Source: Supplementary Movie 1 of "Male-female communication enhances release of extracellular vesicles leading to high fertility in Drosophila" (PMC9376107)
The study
The authors use Drosophila melanogaster females to ask whether the spermathecal secretory cells (SSC), a layer of gland cells around the capsule where sperm is stored, use extracellular vesicles to communicate with the rest of the reproductive tract, and whether mating matters.

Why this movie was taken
It is a live companion to still images of SSC from virgin and mated females. Spermathecae were dissected, held in a fibrin clot in Schneider's medium and imaged by confocal microscopy. Green is CD63-GFP, a tagged mammalian tetraspanin expressed only in the SSC; it marks membranes of endosomes, extracellular vesicles and the end apparatus reservoir (the cell's secretion-collecting structure). Red is a nuclear RFP in the SSC. Left panel (V): virgin. Right panel (M3d): 72 h after mating; the authors' arrow marks one compartment of interest. The imaged section shows a single layer of SSC. One stack per minute for about 30 min; printed clock 00:00 to 00:28 min, read as minutes. Scale bar 10 µm.

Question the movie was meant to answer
How do CD63-GFP-labelled compartments look and behave over time in live SSC, and do virgin and mated females differ?

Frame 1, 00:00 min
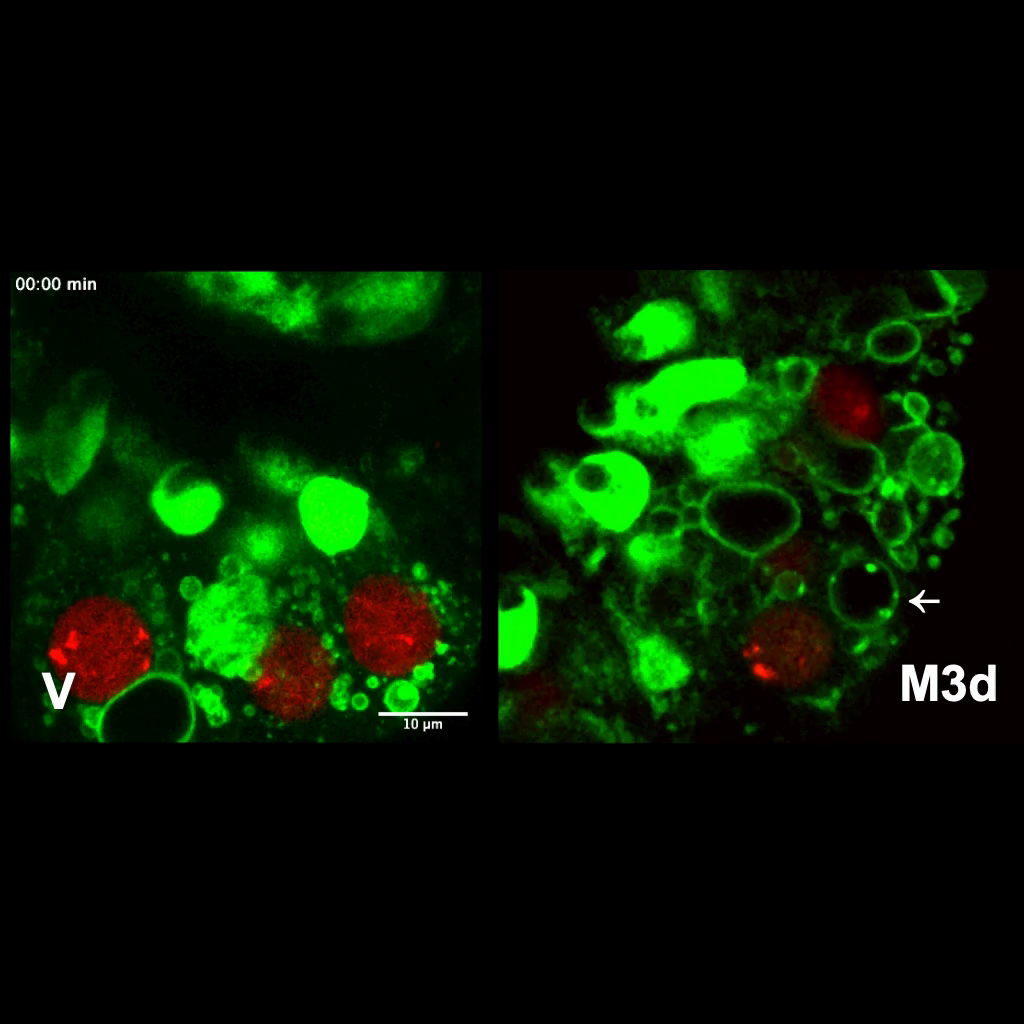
Spermathecal secretory cells are polarised gland cells whose products recruit sperm to the capsule and help sperm stored elsewhere in the tract (PMC3210755). Each collects its secretion in an end apparatus, an extracellular reservoir at the cell's apex drained by a cuticular canal into the capsule (PMC5427495) and probably lined by microvilli. CD63 cycles between plasma membrane and endosomes and is sorted into the intraluminal vesicles of multivesicular bodies, which can be degraded in lysosomes or released as extracellular vesicles. The movie asks how these compartments behave, and whether mating alters them.

Both epithelia show that polarity: CD63-GFP is most concentrated in reservoirs on the capsule-facing side, while RFP-marked nuclei lie more basally. The reservoirs' dense signal probably combines folded membrane and secreted vesicles; their dark notches and round hollows may be CD63-poor secretion or parts of the end apparatus.

Around the nuclei, the cells hold endosome-like compartments ranging from small vesicles to vacuoles about 10 µm across, the largest with CD63 on the limiting membrane and little detectable CD63 inside. Two look multivesicular. The mated cells' arrowed vacuole, about 7.5 µm wide, carries bright puncta along its wall, and the largest sits on the lumenal side, as clumped intraluminal vesicles would. In the virgin, an endosome about 4 µm wide below one nucleus encloses a bright CD63 body about 2 µm wide. Large vacuoles look more numerous after mating, but the virgin has one too, and a single section cannot establish a difference.

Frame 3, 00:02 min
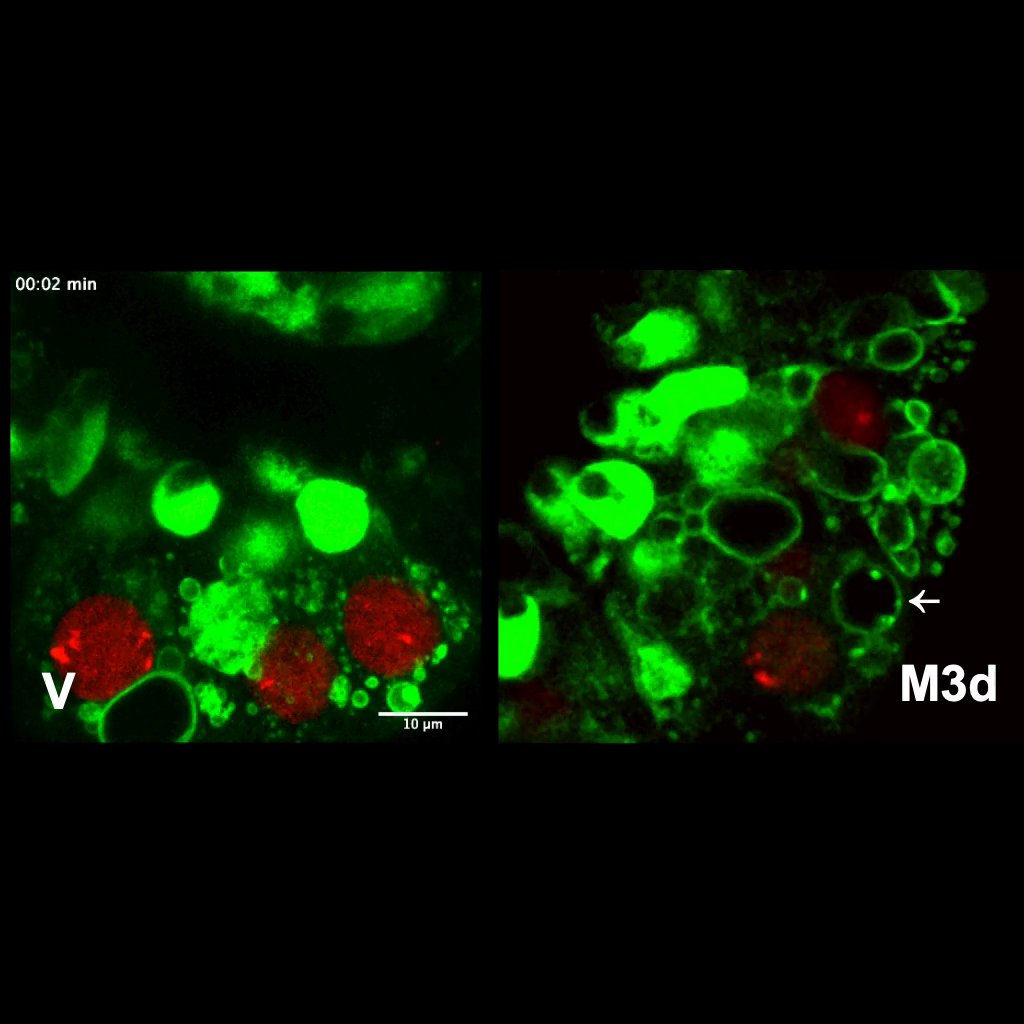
Over these two minutes the secretory cells mostly keep their large compartments intact while their small endosomes rearrange. In both females, the reservoirs retain their dense CD63-GFP and main hollows, so there is no sign of bulk discharge. The small vesicles beside the virgin nuclei and along the mated cells' basal edge change position and brightness, probably through cytoskeletal transport and local jostling, although movement through the thin optical section can look similar. Inside the virgin's 4 µm endosome, the bright CD63 body shifts from the upper part of the lumen to one side, so this internal membrane mass is probably mobile within its limiting membrane.

In the mated epithelium, a cluster of small vesicles stays pressed between a reservoir and the large vacuole without visibly fusing with either. Such lasting contact could reflect tethering or simple crowding. The vacuole's angular basal corner softens slightly, as expected of a deformable membrane, but a small focal shift could also do this.

The arrowed vacuole's largest punctum stays beside the inner face of its wall, nearly 1 µm inside the membrane line. This favours a clump of intraluminal vesicles or an infolded membrane tethered to the wall over freely drifting cargo. No virgin–mated difference in dynamics is evident yet.

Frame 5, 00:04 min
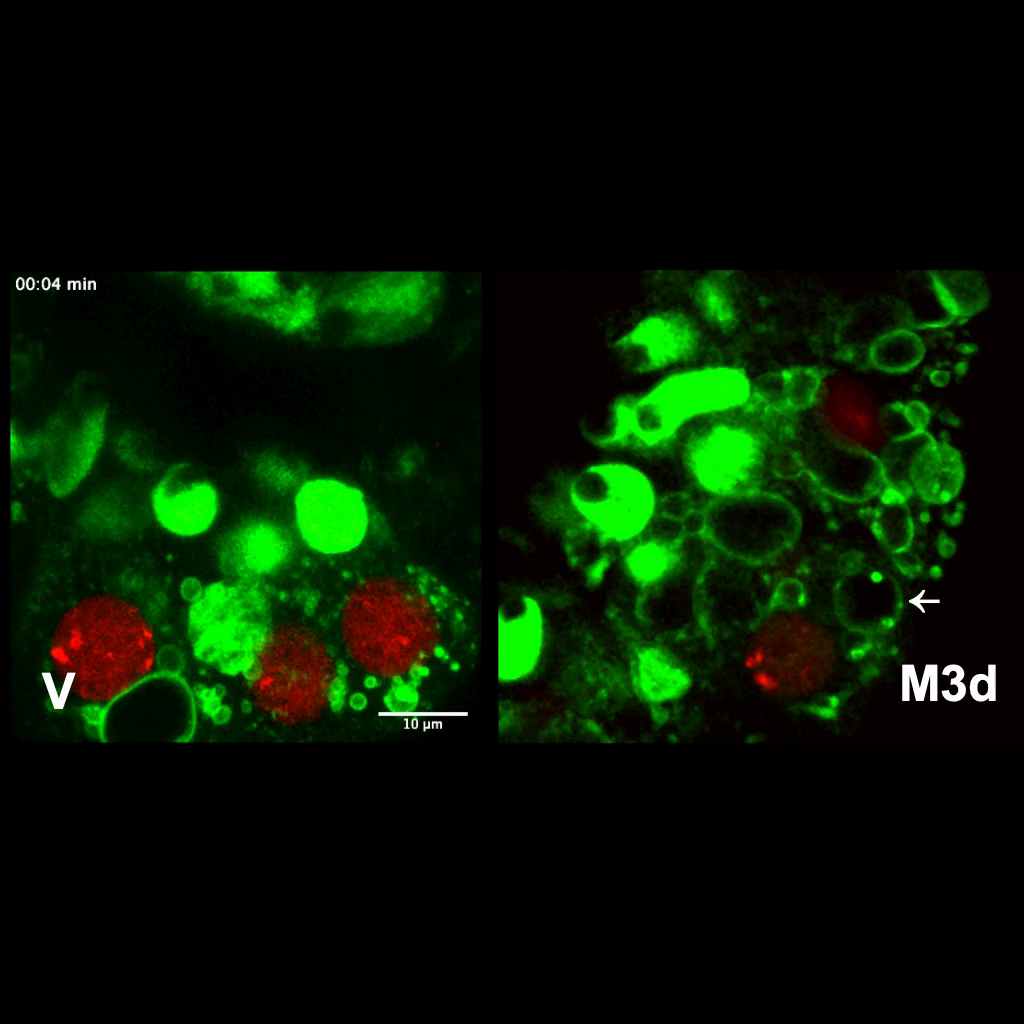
The secretory cells show no clear secretory event here. In the mated epithelium, reservoirs, vacuoles and a nucleus all change together within the last minute, which means the section has moved to another depth; a smaller shift probably affects the virgin too.

The new depth does show how the mated cells are built. A patchy area beside the large vacuole becomes a dense body, probably another reservoir cut nearer its middle, so this is not sudden CD63 delivery. The elongated reservoir's ragged gap becomes a round hollow like its neighbour's, suggesting a recurring CD63-poor structure, possibly part of the end apparatus, rather than random pockets of secretion.

The large vacuole's rim looks fainter and broader, as expected when a curved membrane is cut obliquely, so its earlier change of shape may also have been focal. The adjoining vesicles still touch it without visible fusion. The arrowed vacuole keeps both large puncta, and as its wall blurs the upper one stands out as a compact body on the lumenal side.

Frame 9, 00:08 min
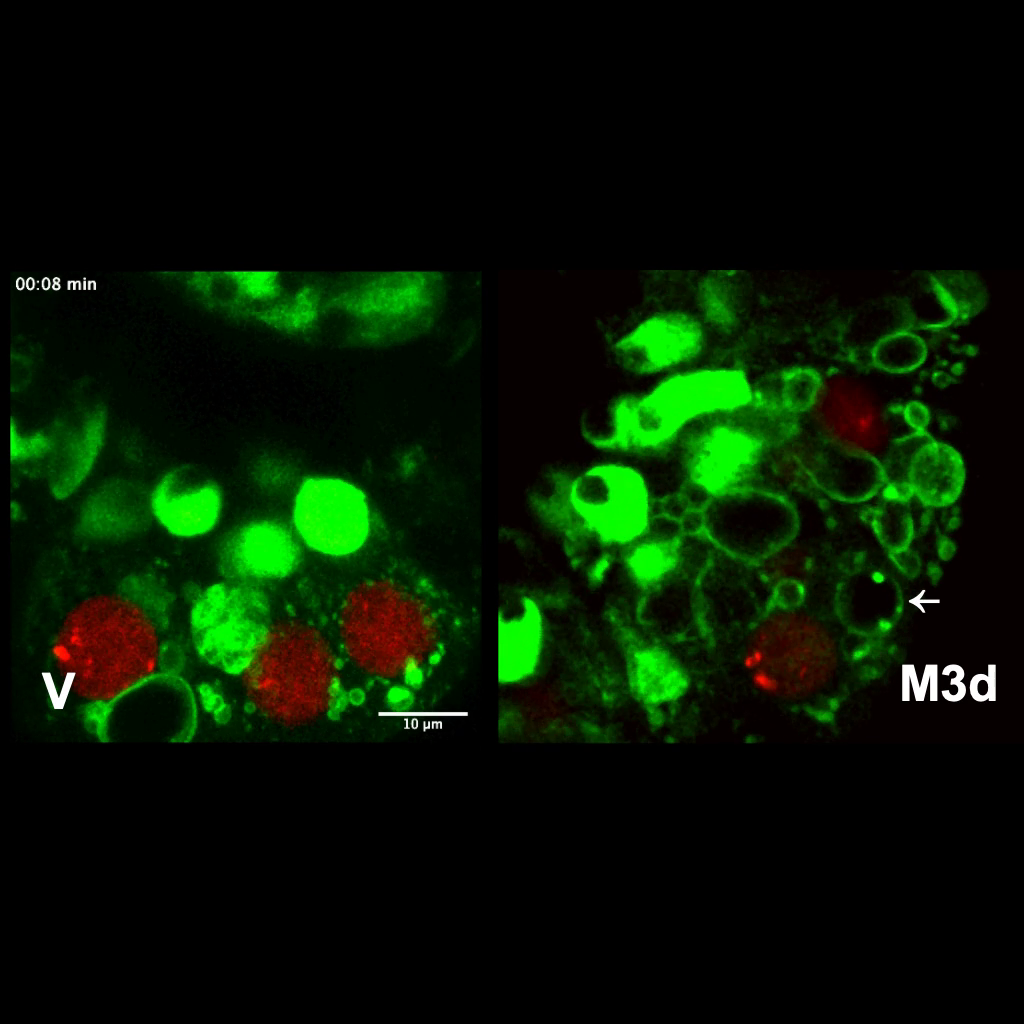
The virgin cells' basal endosomes are the most active compartments now, remodelling within minutes while the reservoirs keep their form. Below one nucleus, a chain of small vesicles bridges to the 4 µm endosome that encloses a bright CD63 body. The chain then breaks up into a compact cluster against the nucleus, while the endosome's limiting ring narrows and fades and its bright body, still about 2 µm wide, remains. The endosome is therefore not being filled by new CD63; either its membrane contracts around existing contents or the section leaves its widest part. Fusion of the chain with the endosome is possible but unresolved. Depth drift contributes, since a neighbouring reservoir broadens and brightens while the nucleus above the endosome shrinks and the next one widens; the reservoir's growth is therefore not evidence of filling.

In the mated cells, the vesicles between reservoir and large vacuole now resolve as a tight cluster with flattened shared borders. They remain separate after eight minutes, favouring stable packing or tethering over imminent fusion. The arrowed vacuole keeps its upper and lower puncta bright throughout, so it shows no clear release.

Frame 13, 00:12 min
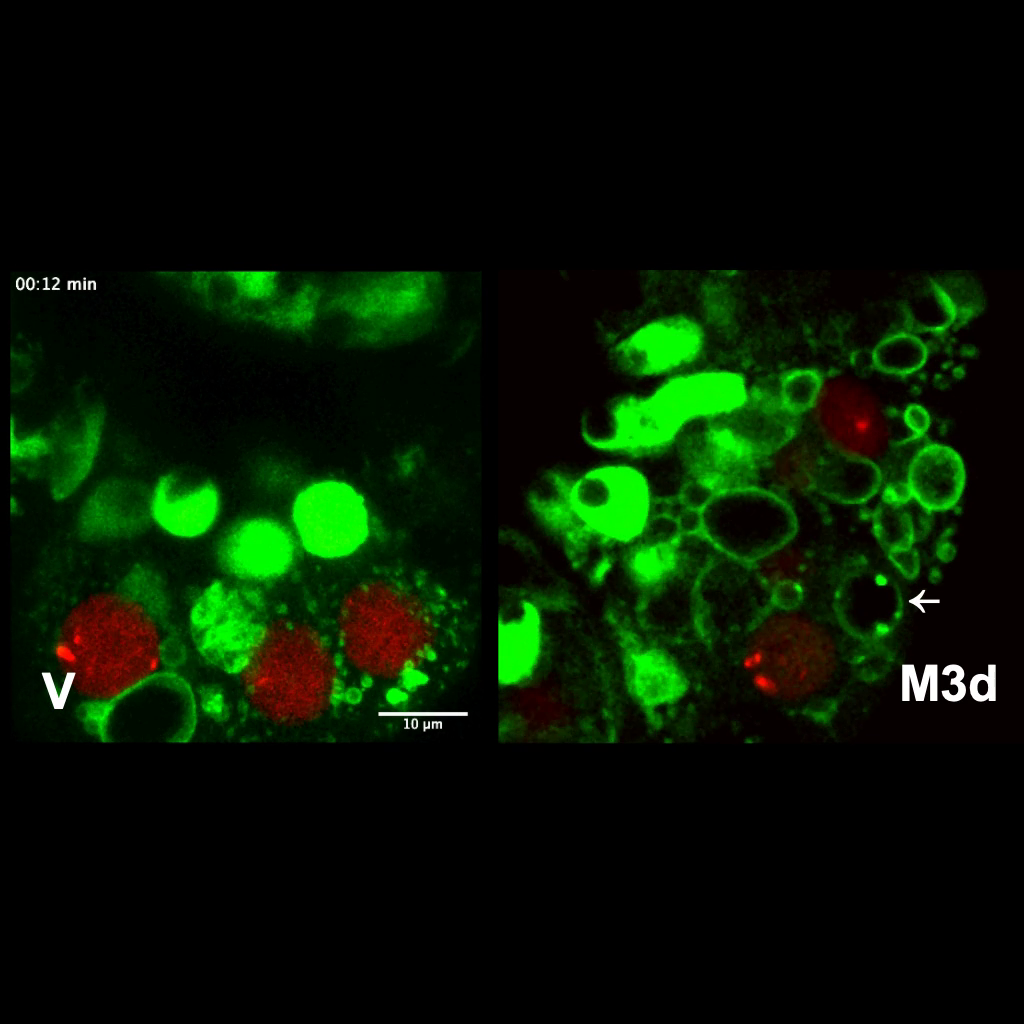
The mated cells' most conspicuous change, the fading of the dense CD63-GFP body beside the large vacuole, is probably not secretion. As it dims, the elongated reservoir's round hollow becomes a ragged gap, the large vacuole's rim sharpens and a nearby nucleus brightens, as if the earlier depth change were being undone. The dense body ends dimmer than it began at 00:00, however, so the section has probably passed its starting depth; local discharge cannot be excluded from one plane. A hazy basal compartment now shows a dark lumen inside its rim. Its interior brightened at the 00:04 depth shift and has cleared steadily since, consistent with its membrane being cut nearer the middle rather than with CD63 leaving it.

The vesicles between reservoir and large vacuole keep separate outlines through this drift, strengthening the case for lasting contact. The arrowed vacuole still holds its upper and lower puncta, with a weaker one between them. The two large ones bulge from the inner face of the wall, so tethered intraluminal clumps are likelier than free cargo.

The virgin's basal endosomes keep regrouping beneath the nuclei without resolved fusion. One reservoir's hollow opens into a capsule-facing notch, but its bulk CD63 signal remains, arguing against emptying.

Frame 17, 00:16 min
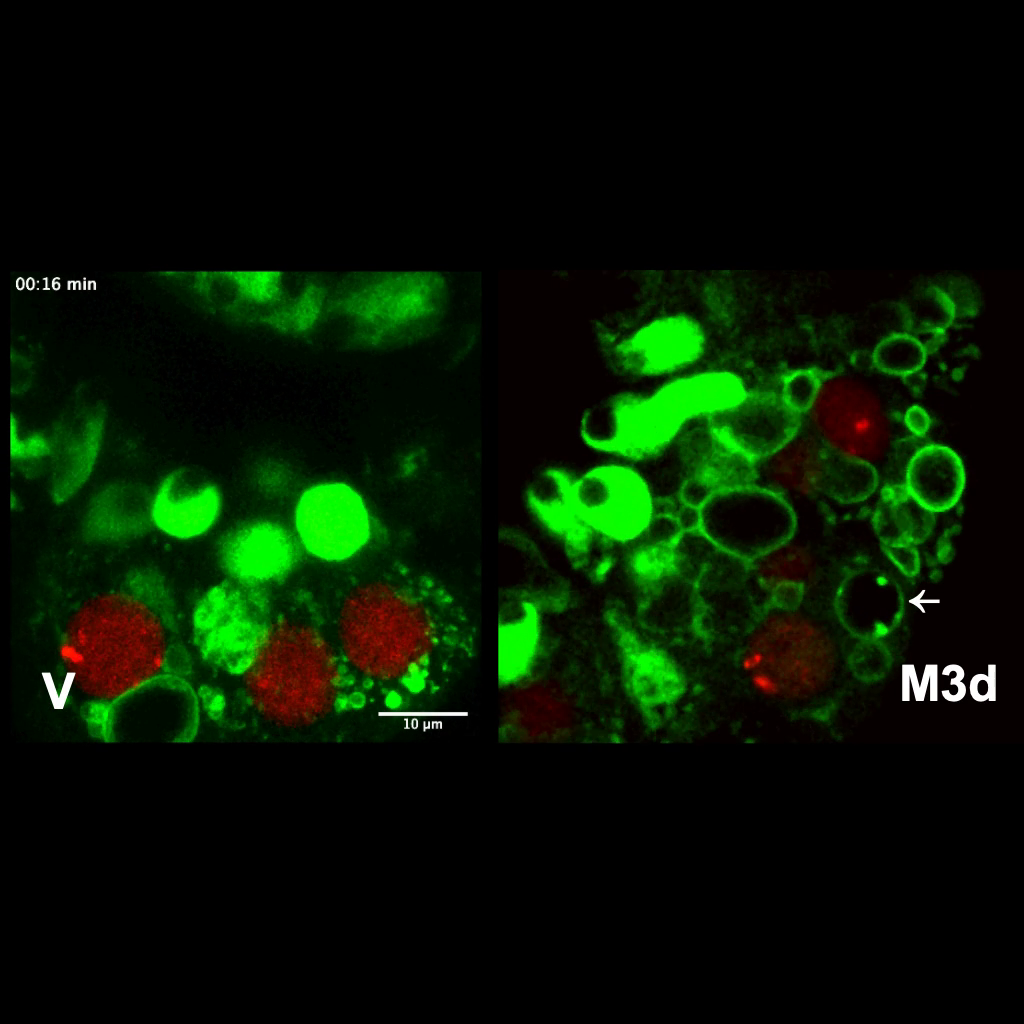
The mated cells' compartments change together again in the last minute, which points to further depth drift rather than a coordinated secretory event. A reservoir beside the capsule-facing one brightens and shows its own dark hollow, strengthening the case that the hollow is a recurring part of the end apparatus.

The elongated reservoir's internal gap, round at 00:04 and ragged at 00:12, has now disappeared, while the separate notch at its capsule-facing tip has become nearly enclosed. The dense body beside the large vacuole dims only slightly further, and the rim of another vacuole begins to emerge between it and the elongated reservoir. The basal compartment's lumen also continues to clear. One slow drift in the same direction, past the starting depth, explains all of these, so the dense body's loss needs no local discharge.

The arrowed vacuole keeps its large puncta on the inner face of its wall. A smaller ring-shaped compartment comes into view against it by about 00:14. The lower punctum has shifted along the wall toward this contact, so it could mark a docking site, though no fusion is visible and a change of cutting plane could mimic the shift. The virgin's basal endosomes regroup modestly while its reservoirs stay full, so neither epithelium shows clear release.

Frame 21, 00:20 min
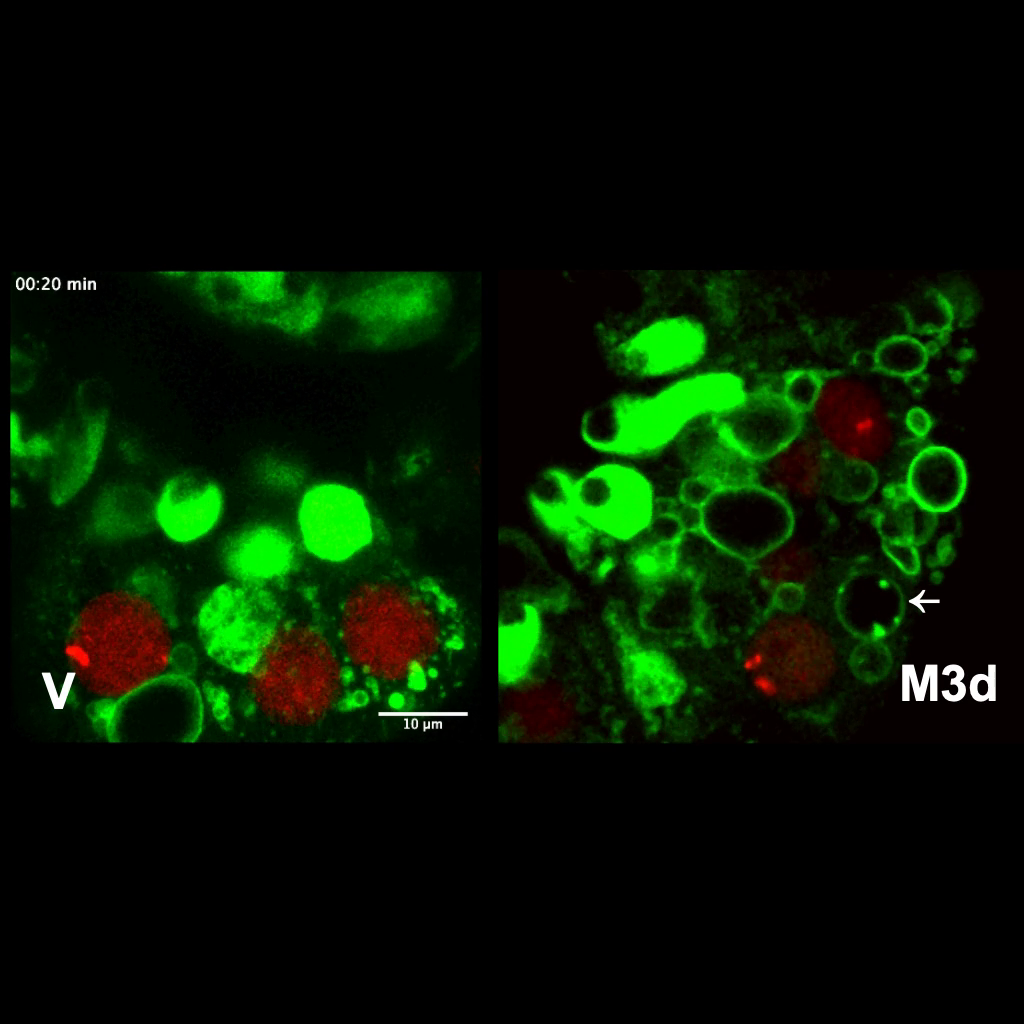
The virgin cells' smallest endosomes are the most mobile part of the system, while larger compartments hardly move. Around the side of one nucleus, scattered CD63-GFP specks give way to fewer, larger clusters: the brightly labelled area there roughly doubles between 00:18 and 00:19 and stays high at 00:20. Probably they gather by cytoskeletal transport and tethering, with fusion possible but unresolved; vesicles entering the section would look similar. Just below, a small ring-shaped endosome and a round compact body persist, while the bright body against the nucleus keeps changing its lobed outline, more like a cluster than one vesicle.

The virgin's notched reservoir partly loses its dark gap as the tissue shifts slightly, which fits a change of cutting plane better than refilling.

In the mated cells, the vacuole against the elongated reservoir becomes distinct as its rim sharpens around a darkening lumen, probably through continued depth drift rather than formation of a new vacuole. Reservoirs keep their hollows, and the clustered vesicles still abut the large vacuole unfused. The arrowed vacuole shows a small rim punctum separate from its lower one, which still lies against the ring-shaped neighbour, so this contact has lasted at least four minutes without visible fusion or release.

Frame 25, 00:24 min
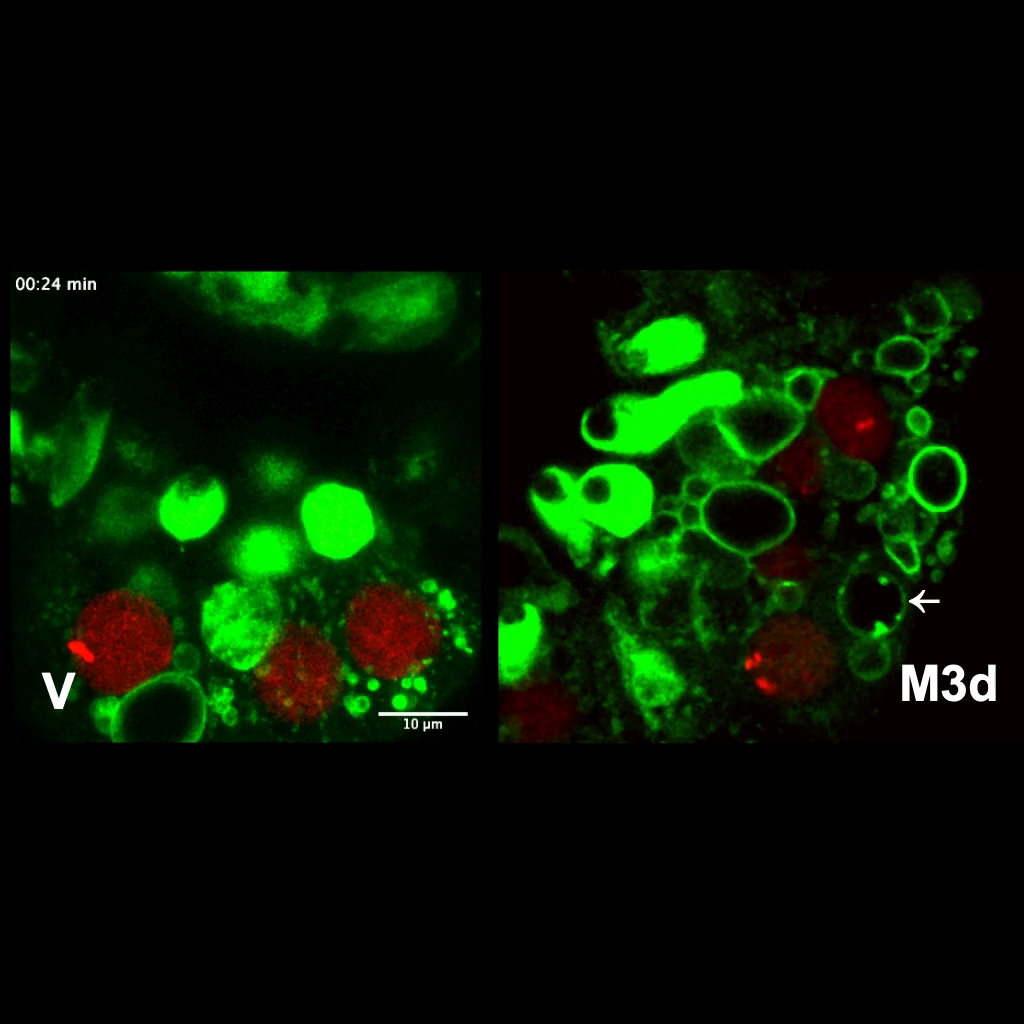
The virgin cells' basal endosomes keep separating and regrouping, and one apparent large compartment now looks like a temporary cluster. The lobed CD63-GFP body against the nucleus becomes irregular within a minute and by 24 min gives way to several small, separate vesicles. Loss of tethering or transport along the cytoskeleton could disperse such a cluster; fission of one endosome, or vesicles crossing the section, remains possible. The rounder body and its ring-shaped neighbour persist. Meanwhile the larger clusters beside the same nucleus stay and brighten, so dispersal is local.

Between the two nuclei, a small ring-shaped endosome appears filled by the end. Inward sorting of CD63 would do this, but so would cutting the vesicle nearer its edge.

In the mated cells, the vacuole against the elongated reservoir now has a sharp rim and dark lumen. The arrowed vacuole's upper punctum fades to about half its brightness at 00:22 and is back at 00:23, while another punctum on the same wall holds steady. It is therefore probably moving or swaying in and out of the section on the inner face, not being lost. The contact with the smaller compartment persists, now for at least eight minutes, without visible fusion. Reservoirs in both females retain their dense CD63-GFP, so neither shows bulk release.

